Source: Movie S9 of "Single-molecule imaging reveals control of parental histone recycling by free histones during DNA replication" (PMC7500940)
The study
The authors rebuild nucleosomes from fluorescently labelled recombinant Xenopus histones on phage lambda DNA, stretch single DNA molecules and tether them by both ends to glass in a flow cell, and replicate them in nucleus-free Xenopus laevis egg extracts while imaging by TIRF microscopy. They ask what happens to parental histones when a replication fork reaches them.

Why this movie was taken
It is one of several example movies of single fork-nucleosome encounters, apparently in regular (not histone-depleted) extract. Yellow is histone H4 labelled with Alexa Fluor 647 (H4-E63C), placed on the DNA before replication; unlabelled histones from the extract are not visible. Red is Fen1-KikGR, a fluorescent protein that decorates replicated DNA (replication bubbles). The DNA itself is not stained. One narrow merged view, with the DNA presumably lying along the long axis. It covers 10-46 min of the replication reaction, about 1 min between frames. Scale bar 2 µm; camera pixel 0.16 µm.

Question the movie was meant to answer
What happens to the labelled histone signal, in intensity and position, when the edge of the replicated DNA reaches it?

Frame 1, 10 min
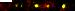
Each bright focus is parental histone H4, held in one or a few nucleosomes along a lambda DNA molecule tethered at both ends. In egg extract, licensed origins fire and paired CMG helicases move apart, unwinding DNA while polymerases copy both strands. Fen1, which in cells processes Okazaki fragments and binds PCNA, coats the new DNA here, so the ends of a Fen1-KikGR tract approximate the forks. A fork must disrupt each nucleosome's DNA contacts. Its old H3-H4 may then be lost to the extract, passed to daughter DNA at nearly the same place, or carried or pushed ahead. These predict, respectively, a focus that disappears, one that stays inside the tract, and one that travels with its edge. Unlabelled extract histones could refill vacated sites unseen.

At 10 min, two strong H4 foci flank a weaker one, with two faint foci farther out on one side; the strong ones probably hold several labelled histones. A weak Fen1 haze overlaps the middle focus, but haze only slightly fainter lies beyond the faint pair and off the DNA axis, so it is probably unbound Fen1 or background and no bubble can be claimed yet. All five foci therefore appear to sit on unreplicated DNA, awaiting forks.

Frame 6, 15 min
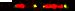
Two or three origins fire, and one parental H4 focus moves ahead of a fork. Fen1 tracts appear at 12 min, two between the middle focus and the outermost strong focus and a third beside the remaining faint focus. By 15 min the two have joined, consistent with converging forks meeting, though patchy Fen1 on one bubble is possible.

Between 11 and 15 min the middle H4 focus moves about 0.65 µm toward the neighbouring strong focus, and still about 0.5 µm when measured relative to that focus. It leads the Fen1 edge by up to 0.5 µm at 13 min, and the edge catches up by 15 min. Its old histones are therefore probably pushed along the DNA, or repeatedly released and recaptured just ahead of the fork, although local DNA slippage could contribute. The faint focus also shifts outward beside its tract, but the central focus shifts equally, so DNA movement explains that better than pushing; its signal dips at 15 min. Its former partner is missing at 11 min, may show faintly under the first Fen1 patch at 12 min, and is gone by 13 min, so bleaching, spontaneous loss and eviction beside a firing origin all remain possible.

The outermost strong focus now has a tract within about 0.4 µm; the central one still awaits a fork.

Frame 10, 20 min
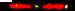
The freely growing bubble, the one with the faint focus, now shows a different fate: its fork passes the parental H4 and leaves it behind. At 16 min the H4 is bright at the tract's outer tip, at 17 min Fen1 extends past it, and from 18 min a weaker H4 signal remains inside, at roughly a third of its 16-17 min level. Its small inward shift goes the same way as that of the two strong foci, so the whole DNA probably moved. Local transfer to daughter DNA fits best, perhaps with some loss, though this focus already flickered before the fork came. Both forks of this bubble advance about 1 µm, one closing on the central strong focus.

At the other bubble, the H4 that had moved ahead of the fork disappears abruptly between 15 and 16 min and is absent in every frame to 20 min, while Fen1 extends over its last position. That timing favours eviction during or just after sliding, although a focus with few dyes could also bleach or blink. This fork closes on the central H4, the gap shrinking from about 1.5 to 0.9 µm, whereas the opposite fork stays about 0.4 µm short of the outermost strong focus, which may impede it; a nearby DNA end is also possible.

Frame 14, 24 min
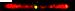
The stalled outer fork now reaches and overlaps the outermost parental H4, part of which stays on the DNA. Fen1 sits short of this focus at 20-21 min, reaches it by 23 min and covers it by 24 min, while the H4 stays put. The H4 dims at 21 min, nearly vanishes at 22 min and returns at 23-24 min at only about a third of its earlier strength, while the central H4, which no fork has crossed, does not dim. The return argues against complete eviction, and Fen1 beside it stays bright at 22 min, so blinking explains the dip better than DNA leaving the evanescent field. The lower level suggests that some labelled histone was lost on fork arrival. The pause was temporary; local transfer is likely, though H4 at the fork tip could still be pushed.

From both sides, forks converge on the central H4, which remains bright and essentially in place, probably still on a short unreplicated stretch. The other bubble extends outward by roughly 0.7 µm, with its inherited H4 visible inside until 23 min and uncertain at 24 min.

Fen1 drops sharply on both sides of the central focus at 24 min. Replicated DNA cannot revert, and the central H4 keeps its brightness, so Fen1 release or slack daughter DNA moving away is likelier than fork retreat or a focus change.

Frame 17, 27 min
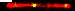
The outermost parental H4 has now been passed by its fork and left behind, as local transfer to daughter DNA predicts. H4 sits at the replicated tip until 26 min; by 27 min Fen1 extends roughly 0.5 µm beyond it. The focus shifts slightly inward, opposite to the fork, much as the central focus does, so DNA movement probably explains that shift. Pushing, left open earlier, is now unlikely here.

The neighbouring bubble's inner fork meanwhile closes a narrow gap and contacts the central H4 at 26-27 min. This focus stays bright and is not driven ahead, but whether the fork has crossed it is unresolved. On its far side Fen1 remains weak, so that stretch could be unreplicated or replicated but poorly decorated.

The H4 inherited by that neighbouring bubble, uncertain at 24 min, is visible again, brightest at 26 min. Its histones were therefore retained, with flickering more likely than loss and reloading. That bubble's outer edge does not advance, suggesting a pause or a DNA end.

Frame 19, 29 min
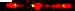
The Fen1-decorated DNA rearranges abruptly while parental H4 stays on it. At 28 min the neighbouring bubble still carries Fen1 right up to the central H4, and weak Fen1 lies just beyond it. By 29 min most Fen1 between this bubble's inherited H4 and the central H4 is gone, and a compact, bright Fen1 mass bulges off the DNA axis on the far side.

That is too sudden for fork progress. A daughter duplex may have detached or broken and coiled up, carrying its Fen1 with it, or Fen1 may have dissociated while an aggregate landed. All three remaining H4 foci stay visible and in order, so an intact DNA path probably still links them and the whole molecule has not left the evanescent field.

The central H4 survives, now at the edge of this mass, so it is neither evicted nor driven ahead. Fen1 on both sides at 28 min suggests the fork crossed it, but does not prove it. Since 27 min the central H4 has drifted about 0.2 µm and the outermost about 0.35 µm the same way, while the inherited H4 has not moved, which fits uneven DNA movement. The outermost H4 now lies about 1.2 µm inside its tract end, supporting local transfer.

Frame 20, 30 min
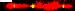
The replicated DNA largely recovers its Fen1 decoration along the stretched axis while all three parental H4 foci hold their places. Fen1 again runs from the inherited H4 almost to the central H4, so its loss at 29 min was temporary. A broken daughter duplex, which I suggested then, is now unlikely on that side. Fen1 dissociating and rebinding, or a slack daughter duplex swinging away and back, fits better; the H4 foci stayed visible throughout, so the whole tether did not leave the evanescent field.

Beyond the central H4, the compact mass gives way to a broad, off-axis Fen1 cloud reaching nearly to the outermost H4. Its dense part spreads about 2.5 µm in a minute over a stretch that already carried Fen1, so this is not fork progress. The summed Fen1 signal also rises by more than half, so unfolding of the existing mass is not enough: loose Fen1-coated DNA probably swung toward the glass, or a Fen1-rich aggregate passed by. Some new replication could be hidden within it.

The central H4 remains bright between weakly decorated flanks, so whether a fork has crossed it is still unresolved. The outermost H4 keeps Fen1 on both sides, supporting local transfer.

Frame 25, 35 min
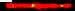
Replicated DNA now forms an almost continuous Fen1-decorated tract, and all three parental H4 foci persist within it. The off-axis cloud is gone by 31 min and the total Fen1 signal falls by about a quarter, so at least some Fen1-bearing material left or moved away from the glass, rather than all of it being drawn back into line. This exposes a compact Fen1 patch beside the central H4, separated by a weak gap from the outer tract. The gap fills from 33 min, through merging forks or Fen1 rebinding.

Fen1 thins between the inherited and central H4 at 31-32 min, while the central H4 stays bright, then recovers and reaches the central focus by 35 min. With Fen1 now continuous on both sides, forks have probably crossed this H4. It stays essentially in place, favouring local transfer over pushing. It is dimmer at 35 min, but its flicker prevents calling that partial eviction.

The outermost H4 fades at 32-33 min and recovers, so its histones were not lost. Its roughly 0.25 µm inward shift resembles that of the nearby tract end, pointing to DNA movement.

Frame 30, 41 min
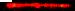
Replication has probably spread across most of this DNA, and its Fen1 coat is now fluctuating and thinning while parental H4 mostly stays in place. Fen1 weakens on both sides of the central H4 at 38-39 min, recovers by 40 min, then breaks into patches toward the outermost H4 at 41 min. Fen1 release as Okazaki fragments mature would explain the thinning, and its rebinding or slack DNA moving in the evanescent field the recovery. The compact mass beside the central H4 persists, probably gathered daughter DNA.

The central H4 shifts about 0.3 µm at 36 min and returns, so it was not pushed. It is bright until 38 min, dims at 39-40 min and is indistinguishable at 41 min. This loss comes minutes after Fen1 surrounded it, so bleaching, blinking or late dissociation fits better than eviction by a fork, although the gap beside it at 39 min leaves the timing of crossing uncertain.

The inherited and outermost H4 flicker but remain within the tract, supporting local transfer.

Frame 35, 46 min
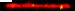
The central parental H4 reappears within replicated DNA, so its absence at 41 min was not complete loss. It is distinct at 42 min, bright at 43 min, nearly lost at 45 min and back at 46 min, within about 0.2 µm of one position. Fen1 over the same stretch remains visible when H4 is missing, so blinking of a few remaining dyes is likelier than DNA leaving the evanescent field. With Fen1 on both sides, this favours old H4 having been transferred locally behind the fork rather than fully evicted or pushed. Yet its typical signal is now only about a fifth of its 35-40 min level, so part of the labelled H4 was probably lost or bleached. The outermost H4 is likewise retained and ends as the strongest focus; the inherited H4 is clear at 42 min but weak by 46 min, so partial loss there cannot be excluded.

The compact Fen1 mass beside the central H4 spreads along the axis at 44 min and is gone by 46 min, probably as gathered daughter DNA straightens out and sheds Fen1 during Okazaki fragment maturation. The outer tract ends no longer advance, suggesting that replication is nearly complete or has reached the tethers.

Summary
In egg extract, forks unwind DNA and copy both strands, and must disrupt nucleosomes in their path. Five parental H4 foci are present at 10 min; one faint focus is lost by 13 min, around the time an origin fires at its site. Two or three origins fire by 12 min, and neighbouring tracts join by 15 min. The middle H4 moves about 0.65 µm just ahead of one fork (about 0.5 µm relative to its neighbour), then disappears between 15 and 16 min and never returns. Another fork passes the remaining faint H4 at 16-17 min and leaves it inside replicated DNA. A third reaches the outermost H4 at 23-24 min and passes it by 27 min. Forks converge on the central H4, which stays bright while a compact Fen1 mass appears beside it at 29 min, possibly gathered daughter DNA. By 35 min Fen1 is nearly continuous, with three H4 foci inside. These persist to 46 min, flickering and dimmer than before, as Fen1 thins and outward growth stops.

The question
Partly answered. Retention near the original site, probably by local transfer to daughter DNA, is the commonest outcome on this molecule: three of four foci that clearly met Fen1 remained within it (20, 29, 35 and 46 min). The outermost H4 is the best case, passed between 24 and 27 min. It held its position during fork contact at 23-26 min; of its roughly 0.4 µm outward shift from 10 to 20 min, about half came by 11 min, before any fork was near. Transfer looks incomplete: this focus dims as the fork arrives and stays at roughly a third to two-thirds of its earlier signal, while the still uncrossed central H4 does not dim in that interval and a pushed H4 focus in a sibling movie keeps its brightness. Display saturation and flicker make these fractions approximate. The middle H4 instead slid, then was probably evicted. The central crossing time is unresolved, and daughter strands are not resolved. Across many molecules in this type of assay, eviction was the commonest fate of labelled H3 or H4, and depleting H3-H4 from the extract made transfer dominant (PMC8056035), so this molecule should not be read as typical.

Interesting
First, the fork approaching the outermost H4 barely advances from about 15 to 22 min, then passes it and continues at least 1 µm, so a tether at that spot cannot be the cause. A dense nucleosome cluster could slow the fork, and stalling at nucleosomes is a known outcome of such encounters (PMC8056035); confidence is low to moderate, because the fork could also have paused for its own reasons. Compare fork speeds on bare DNA and on DNA with mapped, singly labelled nucleosomes and marked ends.

Second, Fen1 gathers into an off-axis mass at 29 min, spreads at 30 min and leaves a compact remnant until about 44 min. The total Fen1 signal jumps by more than half at 30 min and falls by about a quarter at 31 min, so a slack daughter duplex swinging near the glass or a passing Fen1-rich aggregate could contribute. Confidence is low to moderate for rearranged DNA and low for mechanism. Stain the DNA, vary its stretch, and deplete condensin or cohesin.

Third, Fen1 fades and returns on replicated DNA at 24, 29, 31-32 and 38-39 min. The central H4 stays bright during most of these dips, and a sibling movie shows a one-frame Fen1 loss along a whole bubble with its H4 foci still present, so the whole tether leaving the evanescent field is unlikely. Fen1 exchange, slack daughter DNA or a lapse in Fen1 imaging could each explain them; confidence is low. Co-image PCNA and stained DNA, and block ligation or PCNA unloading.

